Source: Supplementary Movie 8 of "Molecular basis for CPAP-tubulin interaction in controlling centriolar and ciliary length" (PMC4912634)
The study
The authors examine how the centrosomal protein CPAP binds tubulin through its PN2-3 domain, and test what wild-type and mutant versions do to microtubules in vitro and to centrioles and cilia in human cells and flies.

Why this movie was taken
It is the buffer-only control of a cell-free microtubule polymerization assay. Companion movies add an extended CPAP fragment (PN2-3EX), wild type or mutant; here no CPAP protein is added. The assay contains 15 µM GTP-tubulin (the paper's tubulin is purified from pig or cow brain) and GFP-tagged fly EB1, used to trace the plus ends of growing microtubules. TIRF microscopy, single panel. Green should be EB1-GFP; the red filaments are presumably fluorescent microtubules or stabilized seeds, but the text provided does not give the colour key. A yellow arrowhead marks a spot beside one filament. Recorded within 5 min after adding control buffer; 150 frames, frame interval not stated, no clock printed. Scale bar 10 µm.

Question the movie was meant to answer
Without any CPAP protein, do the lengths of the microtubules change over time, at which ends and how fast, and where does green signal appear?

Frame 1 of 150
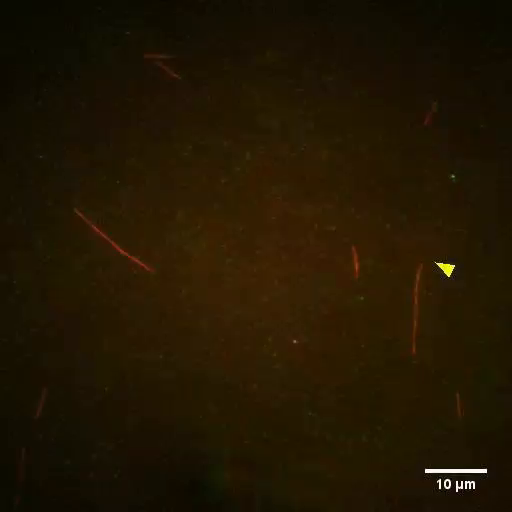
This is a cell-free system of microtubules held near a coverslip in 15 µM GTP-tubulin. αβ-tubulin dimers add to both filament ends, faster at the plus end. GTP hydrolysis lags behind addition, so a growing end carries a stabilizing cap, and losing that cap can trigger rapid shortening. EB1 recognizes the nucleotide-dependent lattice near growing ends, so in other reconstitutions EB1-GFP forms a comet there that fades when growth stops. CPAP's PN2-3 domain binds tubulin and is known to affect plus-end assembly. With buffer alone, this movie should show the baseline against which the CPAP fragments are judged.

At the start, about nine sparse filaments lie well apart, from roughly 4-5 µm to about 16 µm long; these are probably labelled seeds or microtubules. The filament by the arrowhead spans about 15 µm, and the arrowhead points near its upper end, perhaps where growth will be followed. EB1-GFP shows only a diffuse haze and scattered specks, with no clear comet on any filament end. Either the ends are not growing yet, or their EB1 signal is too weak to separate from the background of free protein. One frame cannot reveal growth or shrinkage, and without comets I cannot assign plus ends.

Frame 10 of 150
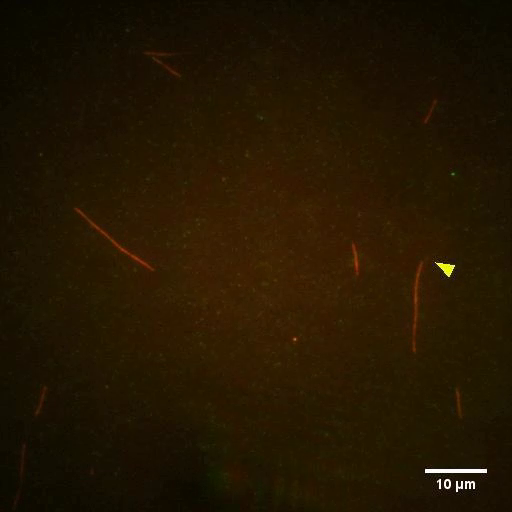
The microtubules show no clear net growth or shortening over these nine intervals. The arrowhead filament stays about 15 µm long and the longest one about 16 µm. Their small shift is shared by fixed specks, so it is sample drift, not gain or loss of tubulin. The two filaments near the top look slightly longer, but they were faint and poorly resolved at first, so I would not count this as growth.

EB1-GFP still forms no lasting comet at any end. The brightest spot stays put away from the filaments, probably as protein stuck to the glass, and a spot just below the short central filament at the start did not persist. The ends are probably paused, still nucleating new lattice on stable seeds, or growing too little to detect. If the seeds carry more dye than the free tubulin, short extensions could also be too dim to see. Plus ends remain unassigned, and the unknown frame interval rules out a rate.

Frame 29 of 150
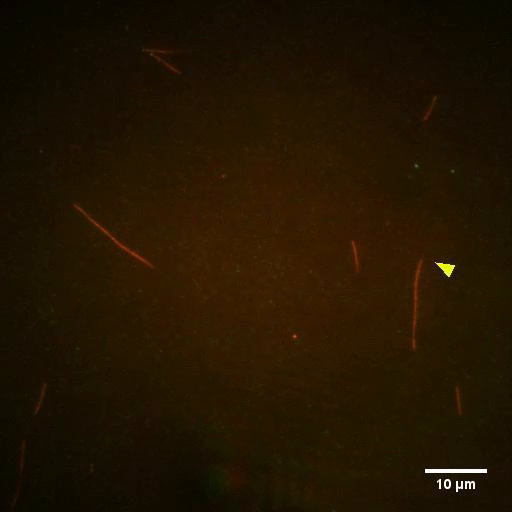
The microtubules begin to cycle: two of them add tubulin at their upper ends, then lose it. The arrowhead filament's upper end creeps out by about 0.5 µm from frame 11 to 19, at roughly 0.06 µm per frame, and carries a distinct EB1-GFP spot by frames 16-20. The spot fades as the end shortens over frames 20-23, and by frame 29 the end is back near its starting place. The longest filament follows, gaining about 0.8 µm at its upper end from frame 18 to 25, with EB1-GFP bright at frames 20 and 24-25, then losing most of it by frame 28. Their lower ends hold still, and the two rises come at different times, so shared drift cannot explain them.

Tip signal with outward movement, and no signal after the loss, fits GTP-tubulin adding to an end whose new lattice binds EB1, followed by catastrophe when the protective cap runs out. In another reconstitution, EB1-GFP likewise marked growing ends but not idle or shrinking ones (PMC2761489). These upper ends are probably plus ends, and stopping near the old length suggests stabilized seeds underneath. The short filament above and beyond the arrowhead shows a similar but smaller change of about 0.3 µm near frames 20-25. The other filaments stay close to constant. The fixed EB1-GFP spot away from the filaments is probably stuck to the glass, and a second one at frame 29 is new there.

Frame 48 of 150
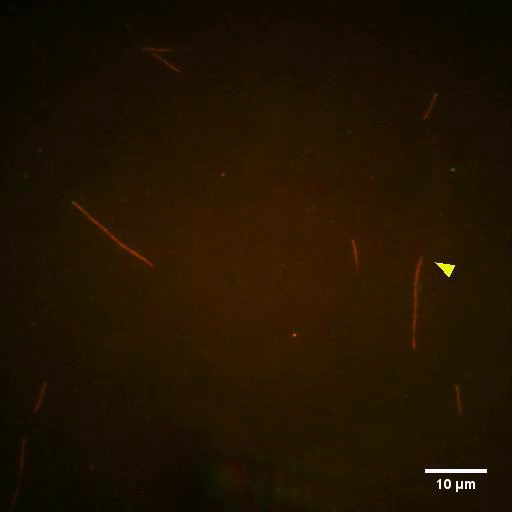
The arrowhead microtubule goes through a second, clearer growth and catastrophe at the same upper end. From frame 31 to 39 it adds about 0.7 µm, at roughly 0.07 µm per frame, led by a bright EB1-GFP spot from about frame 32 to 38. The spot weakens at frame 39 as the end stops advancing, and by frame 42 the new length is gone while the lower end has held. Fading EB1 just before the loss fits a cap that shrinks once addition slows, although the nucleotide state is not imaged. Stopping again at the same place supports a stable seed below, and repeated growth at one end strengthens the view that it is the plus end, where the arrowhead points.

The longest filament's upper end starts another round near frame 44. By frame 48 it is about 0.4-0.5 µm out with a small EB1-GFP tip, again with its lower end still. The short filament beyond the arrowhead carries brief EB1-GFP at its upper tip near frames 36 and 48 with little more than 0.1-0.2 µm of gain, too small to call growth. The short central filament shows no measurable change. Without CPAP, tubulin addition is therefore frequent at some ends but ends early. The fixed EB1-GFP spot stays in place, as expected for protein on the glass, and brief specks in the filament channel are probably passing tubulin aggregates.

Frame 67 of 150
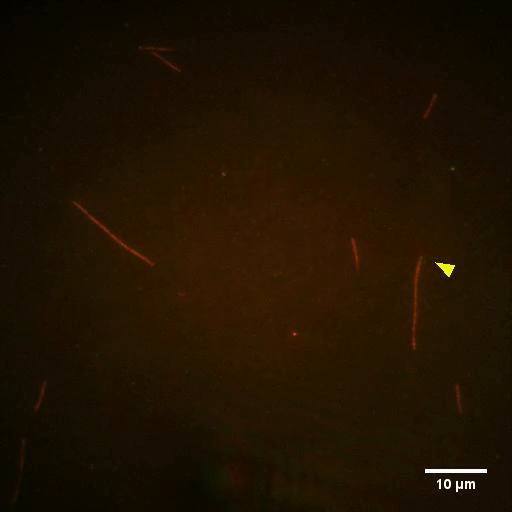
Growth attempts keep starting and failing. The longest microtubule's upper end loses its roughly 0.5 µm extension between frames 49 and 51, along with its EB1-GFP spot, so the growth seen just before was real and ended in catastrophe. The same end edges out again by about 0.3-0.4 µm from frame 62 to 66. The short central filament makes its first visible attempt: EB1-GFP appears at its upper tip over frames 60-63 with a gain of about 0.3-0.4 µm, and both vanish by frame 64. The filament near the lower left edge gains about 0.6 µm at its upper end from frame 54 to 59 and loses it by frame 60.

These attempts occur at different times on separated filaments, so each end probably starts and fails on its own, as chance events at single tips would. The lower ends do not join in; the central filament's lower end flickers by a few tenths of a micrometre without building into growth, perhaps because its tip moves in and out of the thin illuminated layer. The arrowhead filament's upper end rests through most of this stretch, then begins to edge out at frame 67. Each retreat stops near the same length, as a stable seed would make it. EB1-GFP also stays in one fixed spot away from the filaments, probably glass-bound.

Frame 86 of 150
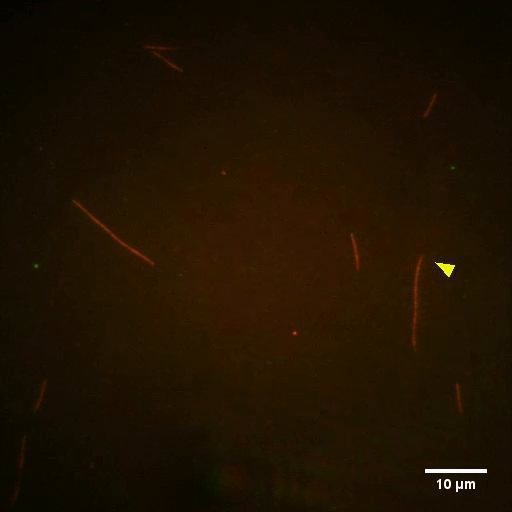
The short central microtubule now grows in earnest at its upper end, after only a brief attempt before. EB1-GFP gathers on that tip at frames 79-80 and stays with it as the end moves out by about 0.7 µm by frame 86, roughly 0.07 µm per frame, while the lower end shows no matching trend. Persistent signal on an advancing tip fits GTP-tubulin adding to a plus end whose fresh lattice binds EB1. The long wait before this start suggests a chance nucleation step on the seed's end, which other filaments pass at their own times.

The other active ends continue their small cycles. The arrowhead filament's upper end gains about 0.4 µm with EB1-GFP at frames 68-69 and is back by frame 72; from frame 82 it starts again and is about 0.3 µm out by frame 86, with an intermittent EB1-GFP tip. The longest filament's small extension fades by frame 70, and its upper end begins another advance near frames 85-86. The filament near the lower left edge loses about 0.5 µm from its upper end between frames 73 and 74. The fixed EB1-GFP spot persists, and a new one at frame 86 lies away from any filament, probably on the glass.

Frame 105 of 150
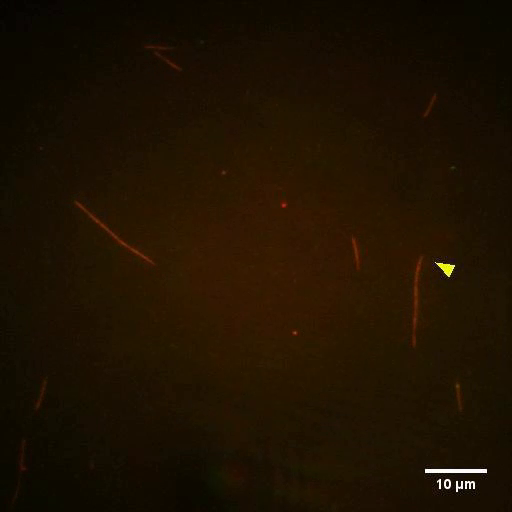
Three microtubules lose their new growth here, two of them almost together. The short central filament's upper end keeps extending more slowly, about 0.04 µm per frame, to roughly 1.4 µm beyond its resting length at frames 101-102, with an EB1-GFP tip that comes and goes. It then drops to near the starting length by frames 104-105 and the EB1-GFP is gone, while the lower end shows no matching loss. The longest filament's upper end advances by about 1.1 µm from frame 85 to 101, led by EB1-GFP for most of that time, and loses it all between frames 101 and 103. Slow gain and fast loss fit GTP-tubulin addition until hydrolysis overtakes it and the cap is lost, though the cap itself is not imaged. Both stop near their pre-growth lengths, as stable seeds would make them.

The arrowhead filament's upper end reaches about 0.5 µm of growth at frame 91, its EB1-GFP having faded, and has lost it by frame 93. The losses of the longest and central filaments start about one frame apart; with several ends cycling independently this is probably coincidence, but a shared disturbance is possible. Smaller gains with EB1-GFP appear on the short filament beyond the arrowhead near frames 93-97 and at the lower left filament's upper end up to frame 105. EB1-GFP also brightens at the upper end of the short filament below the arrowhead one at frame 105, without measurable growth so far.

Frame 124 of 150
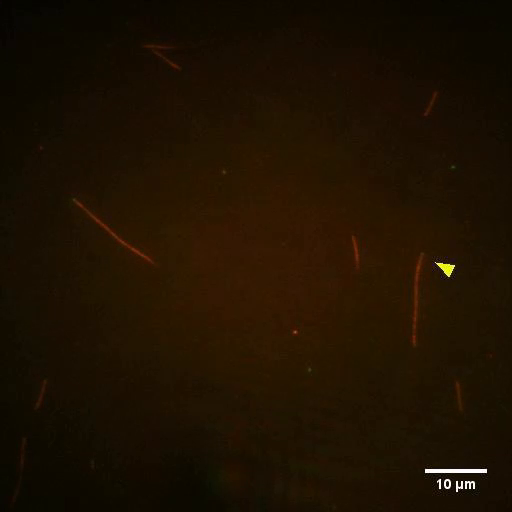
After the shortening, the microtubules pause and then start again at the same ends. The longest filament's upper end rests until about frame 119, then regains EB1-GFP and has advanced about 0.4 µm by frame 124. The arrowhead filament's upper end makes a weak attempt of about 0.3 µm around frames 108-114, with EB1-GFP flickering on its tip, then begins a steadier advance and is about 0.3-0.4 µm out with EB1-GFP at frame 124. Renewed GTP-tubulin addition at an end that has grown before is what a plus end on a stable seed should do, and supports the assignment.

The short central filament stays near 5 µm, where its shrinkage stopped. EB1-GFP marks its upper tip brightly at frames 121-123, and the tip shifts out by about 0.3-0.4 µm, close to what the bright spot's own spread could produce; both are gone by frame 124. This is probably a failed regrowth, or brief binding without much new lattice. The longest filament's lower end shows a faint EB1-GFP touch around frames 119-122 with no clear lasting gain. The short filament below the arrowhead one lost its bright EB1-GFP at once without elongating, and a weaker signal returns briefly near frame 120, so that end has still not clearly grown. Isolated EB1-GFP spots away from filaments are probably glass-bound.

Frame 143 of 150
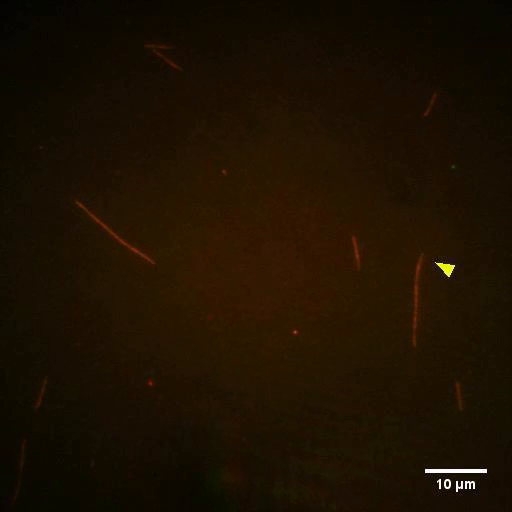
The longest and the arrowhead microtubules both end a round of growth in catastrophe, about three frames apart. The longest filament's upper end reaches about 0.7 µm by frames 129-130, then loses it by frame 132 with its EB1-GFP tip, while its lower end holds. The arrowhead filament's upper end shows its largest growth so far, about 0.9 µm beyond its resting length. It advances at roughly 0.07 µm per frame with a bright EB1-GFP spot up to frame 129, barely moves from frame 129 to 133 as the spot weakens, and loses the whole extension between frames 133 and 134. A stall with fading EB1 before an abrupt loss fits hydrolysis catching up with slowed tubulin addition and thinning the cap.

Each filament returns to its earlier baseline, again as a stable seed underneath would make it, and neither is rescued partway down. Repeated gain and loss confined to the same end on each makes these the probable plus ends. The arrowhead filament's end is already about 0.3 µm out again by frame 143, while the longest stays idle. The short central microtubule remains near 5 µm without a lasting EB1-GFP tip. Specks seen only once away from the filaments are probably passing tubulin aggregates. Without CPAP, growth here is recurrent but shallow.

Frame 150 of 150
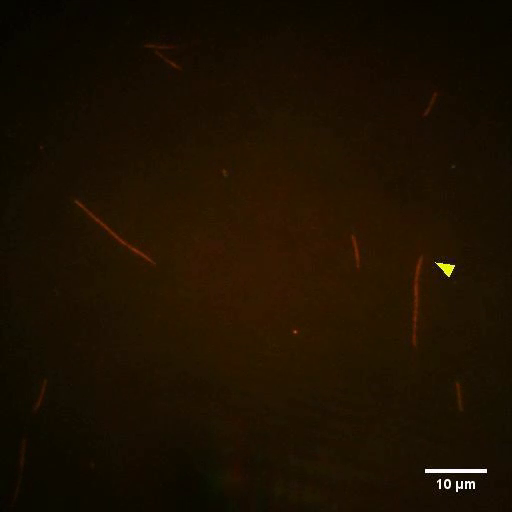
The microtubules finish the movie back near their resting lengths. The arrowhead filament's upper end makes one more small advance, about 0.3-0.4 µm out at frames 143-145, and is back by frame 149. The longest filament's upper end stays put without clear EB1-GFP. Its lower end instead carries an EB1-GFP spot, brightest at frame 147 and nearly gone by 149, with no gain beyond about 0.2 µm. This is probably brief binding or an aborted addition of tubulin. It does not overturn the plus-end assignment, because in another reconstitution EB1-GFP tracked both plus and minus ends when they grew (PMC2761489), but polarity is not marked here. The short central filament's upper end may edge out by 0.2-0.3 µm at the very end, without a bright comet.

Over the whole control, several upper ends repeatedly add tubulin under a weak EB1-GFP spot and then lose it back to the seed. The gains are mostly 0.3-1.4 µm and the losses take one to a few frames. Starting growth is therefore not the main limit at the active ends; staying in growth is. Without a frame interval, rates per minute cannot be given.

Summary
In this cell-free system, αβ-tubulin adds to microtubule ends. In other reconstitutions EB1 marks growing ends but not idle or shrinking ones (PMC2761489), and loss of the stabilizing cap triggers catastrophe. Here, nine sparse filaments, probably stabilized seeds, keep nearly constant bodies, but several upper ends cycle through short growth and abrupt loss under a weak EB1-GFP spot. The arrowhead filament gains about 0.5-0.9 µm in rounds ending near frames 20-23, 40-42, 91-93 and 133-134, with smaller attempts between. The longest filament gains about 0.8, 0.5, 1.1 and 0.7 µm, with losses near frames 26-28, 49-51, 101-103 and 130-132. The short central filament makes a brief attempt at frames 60-63, then extends by about 1.4 µm from frame 79 to 101-102 and loses it by 104-105. Every loss stops near the same baseline and no partway rescue is seen. Added lattice is several times dimmer than the body, as expected if the seeds carry more dye. Growth is therefore recurrent but shallow, limited mainly by early catastrophe; why it ends so early is not shown.

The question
Without CPAP, lengths do change, but only by about 0.3-1.4 µm and without lasting net gain. The clear changes occur at one end of each active filament, the upper one, probably the plus end. Growth runs at about 0.04-0.11 µm per frame, and losses at about 0.2-0.9 µm per frame. Rates per minute are unavailable because the frame interval is not stated. EB1-GFP sits on these tips during most growth and is weak or absent after shortening. It also appears as spots off the filaments, probably on glass, the brightest fixed from the start. The arrowhead points at one of the most active ends. Some other filaments show smaller changes of 0.3-0.6 µm, and their lower ends show at most brief signal. CPAP's effect requires the companion movies: in the EE343RR one, the arrowed filament's dynamic end reaches roughly 4 µm beyond its stable part before shortening, farther than any end here. That is a single filament and not a test.

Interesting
1. Growth at some ends stalls before catastrophe while EB1-GFP fades: the arrowhead filament at frames 37-39 and 129-133, and less clearly the central one, which slows from about 0.07 to 0.04 µm per frame. The longest filament still has EB1-GFP one frame before its loss near frame 102. A thinning cap would explain the stalls. Confidence is moderate for the arrowhead filament and low as a rule. Faster imaging with calibrated EB1-GFP across many catastrophes could test it.

2. Some losses nearly coincide, such as the longest and central filaments near frames 102-104 and the longest and arrowhead filaments near 131-134. Among about sixteen losses on four filaments, six pairs on different filaments fall within three frames, when about four would be expected by chance, so a shared cause is not supported. Many more filaments, with flow and temperature recorded, would settle it.

3. EB1-GFP sometimes visits tips with little or no growth, including the central upper tip at frames 121-123 and the longest filament's lower end at frames 146-148. These may be failed nucleation attempts, brief minus-end growth or chance binding. I am confident of the visits, not their meaning. Polarity-marked seeds, brighter free tubulin and a no-tubulin control could distinguish them.

